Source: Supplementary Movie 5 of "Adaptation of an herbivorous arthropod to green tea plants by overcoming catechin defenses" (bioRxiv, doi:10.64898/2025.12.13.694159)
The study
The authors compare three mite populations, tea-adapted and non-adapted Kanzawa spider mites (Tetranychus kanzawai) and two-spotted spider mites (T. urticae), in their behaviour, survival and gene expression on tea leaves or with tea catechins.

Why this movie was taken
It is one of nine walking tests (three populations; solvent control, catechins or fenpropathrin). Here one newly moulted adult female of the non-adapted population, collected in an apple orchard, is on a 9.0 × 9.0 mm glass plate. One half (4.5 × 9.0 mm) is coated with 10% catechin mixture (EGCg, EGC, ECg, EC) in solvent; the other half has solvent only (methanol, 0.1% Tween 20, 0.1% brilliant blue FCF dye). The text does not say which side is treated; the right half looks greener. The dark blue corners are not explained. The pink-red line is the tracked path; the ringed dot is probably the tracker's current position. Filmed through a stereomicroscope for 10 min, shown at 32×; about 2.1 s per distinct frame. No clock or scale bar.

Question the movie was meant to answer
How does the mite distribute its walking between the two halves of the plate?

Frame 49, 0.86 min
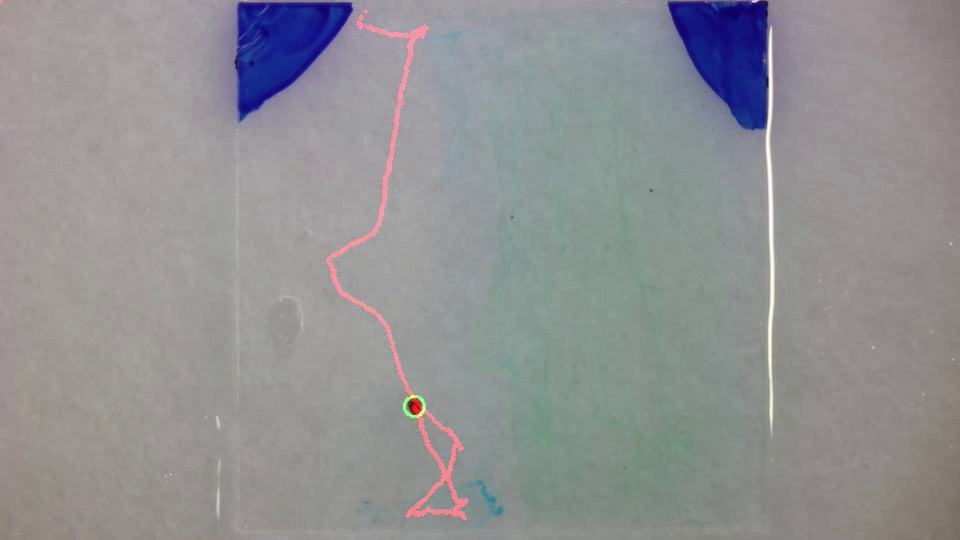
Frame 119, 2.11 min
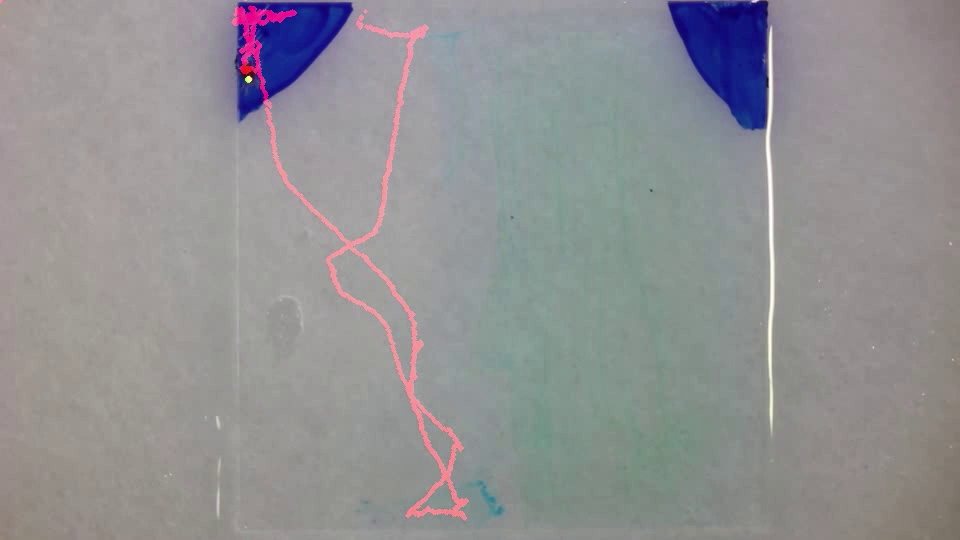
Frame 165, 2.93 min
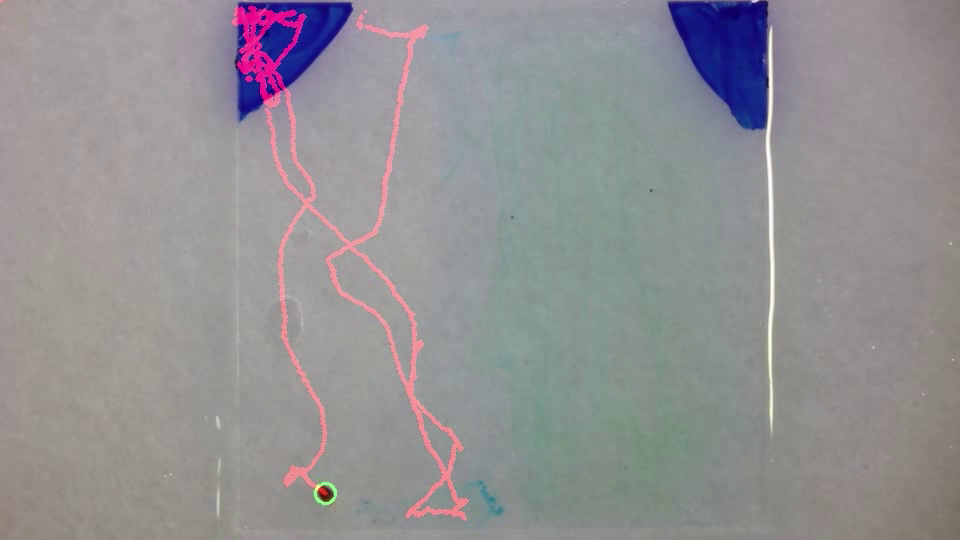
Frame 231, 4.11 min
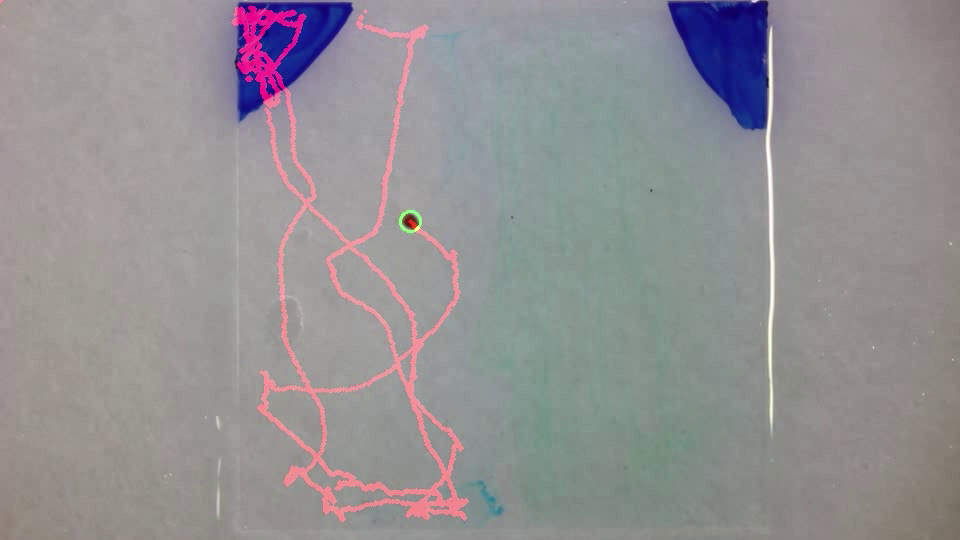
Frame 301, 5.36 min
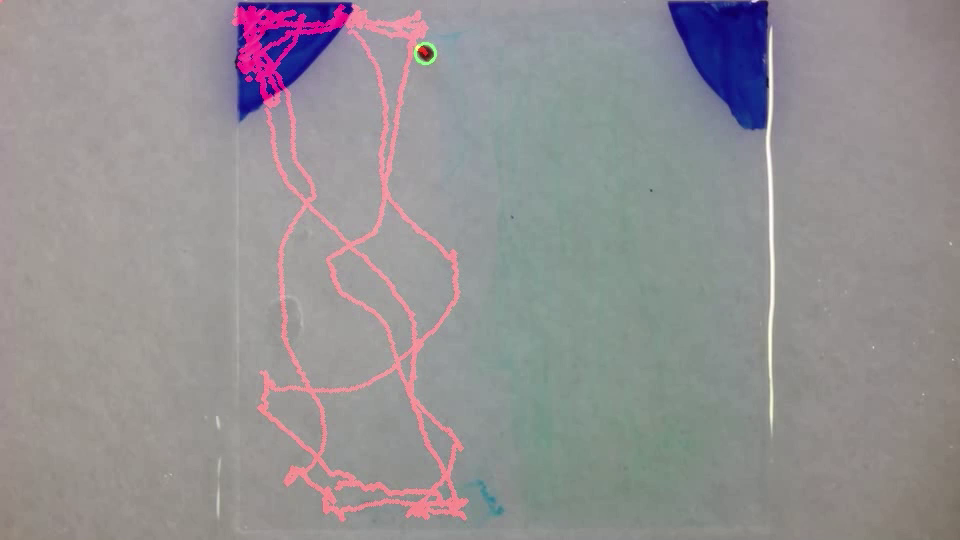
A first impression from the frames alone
Reversals line up along a band ahead of the strong tint, so she turns before her body reaches it. Seen: turns near 0.2, 0.5, 0.8, 4.0, 5.4, 5.9, 6.3 and 6.7 min fall in a similar band at several heights on the plate, some on open glass away from edges. Known: spider mites carry taste and touch sensilla on the front legs and palps, and catechins are barely volatile. Inference: her front legs may touch thin residue in the faint fringe, giving early contact rejection. Because the distance exceeds her body length of about 0.34 mm, leg reach to the strong coating alone is unlikely to explain it. Either residue spreads beyond the visible coating, or she uses a felt boundary, a weak short-range volatile or her own earlier track. A similar hook far from the midline (about 2.9 min) shows that not all turns are responses to the coating.

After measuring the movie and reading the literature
Mite turns back at the coating's faint smear
One spider mite from an apple orchard turned back on all 11 of her approaches, about 1 mm before the middle of a half-coated glass plate, and probably did so because a faint smear of coating spread that far and her front legs could touch it, though neither the chemical nor the leg contact was measured.

Two things that would settle the cause cannot be seen here: catechin in the fringe, and leg contact at the turns. There is also no dye-only border for this population.

The turns themselves are real. Re-tracking gives 11 excursions ending 0.64-1.44 mm short of the midline. She crossed on 0 of 11 approaches, against 12 of 12 and 17 of 17 in two solvent controls. Walks built from her own steps never did this without a barrier or with one at the midline. But this is one animal; five turns belong to one bout and four lie beside a plate edge.

The scatter of the turns is no tighter than a wall would give. Yet no straight wall describes her well: she turns further back from her limit than predicted, and made no comparable reversals between 1.6 and 3 mm short of the midline (P = 0.015 each).

The plate suggests why the limit is off-centre. Its tint does not end at the midline; a faint fringe begins 1-1.4 mm before it. On open glass, seven turns put her body centre on the 25% tint contour (0.04 +/- 0.16 mm), following its shape better than shuffled contours (P = 0.03). Foreleg tips reach about 0.44 mm ahead of body centre in the authors' photograph, so she could touch tinted glass. The reader's claim that leg reach is too short holds for the nominal midline but mostly not for the visible coating.

Against this: across all 11 turns the contours fit worse than the midline, the seven were chosen afterwards and reduce to four events, and a wall laid along the contour does not reproduce her path fully. Contact rejection at a spread coating is therefore likely, not shown.

Other movies agree in part. The fenpropathrin mite turned short in 5 of 6 approaches, the two-spotted mite on catechin in 4 of 6 but mostly nearer the midline, and even the tea-adapted mite turned back 4 of 14 times in this range. Dye alone did not repel in Movie 8, where the mite used the more dyed half. A volatile is unlikely, as the source calls catechins non-volatile. A felt edge remains possible.

The paper reports contact irritancy, plots this track (Fig. 1g, PI -1.00) and scores time per half (Supplemental Fig. 1-2); Supplemental Fig. 1-1 is another experiment. The nearest other paper opened describes decisions at foreleg touch on leaves (PMC9409760). What is left is the turn position and a caution: a nominal midline may not mark where the coating begins.

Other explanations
1. Leg reach to a coating ending exactly at the midline: about 4%. Closest approach 0.64 mm exceeds reach of about 0.44 mm; the reader is right on that.
2. Weak short-range volatile: about 7%. Source calls catechins non-volatile, untested here. TSSM turned 0.26-0.66 mm short, but that is another species.
3. Felt boundary, surfactant or dye edge without catechin: about 13%. For: cannot be tested in this population (negative controls are uniformly coated), and in Movie 6 all 6 turns had dye under the body (0.46-0.95 of streak level). Against: Movie 8's mite uses the more dyed half, tea-adapted mite crosses 9 of 14.
4. Own track or learned place: about 4%. She crosses her own track, and the very first approach (0.12 min) turned 1.33 mm short; but that one is beside the start edge.
5. Random reversal or edge-following for the whole set: about 2%. 0 of 11 versus 29 of 29; 4 single turns beside edges may be of this kind.

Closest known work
- Source preprint 10.64898/2025.12.13.694159 (opened): nearest. Same animal, track and contact irritancy; it scores time per half. Left as new: where the turns lie (11 of 11 short of midline) and that they lie near a visible fringe.
- PMC9409760 (opened): spider mites decide whether to climb a leaf once forelegs touch it; the authors read this as short-range foreleg smell. Same: decision at foreleg touch. Differs: leaves, no treated border or turn positions.
- PMC9666306 (opened in part): T. kanzawai avoids ant traces; settlement choice, no border geometry.
- PMC9892025 (not opened; abstract): caterpillar-trace avoidance.
Penman et al. 1986 (cited by the source) was not read. Searches found nothing closer.

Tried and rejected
- First ring detection failed on green Movie 2; redone with background subtraction. Movie 8 tracked in 395 of 562 frames, gaps interpolated.
- Tighter-than-chance clustering: not supported by SD (P = 0.62); but simple straight-wall reflection is also rejected on shortfall and on the empty middle zone (P = 0.015 each). A wall slanted along her own turns fits shortfall (P = 0.14) but not the empty zone (P = 0.005), and is circular.
- All 11 turns against tint: no better than the midline.
- Movie 6 dye test: uninformative, since dye is widespread under all 6 turns.
- Movie 8's treated half is barely tinted, so its coating front cannot be located.
- Sparse-track speed (0.18 mm/s) is a lower bound and not comparable with the authors' 0.30 mm/s cutoff.
- Reader's 0.34 mm body length: 0.36 mm for the dark body, omitting pale front and forelegs.

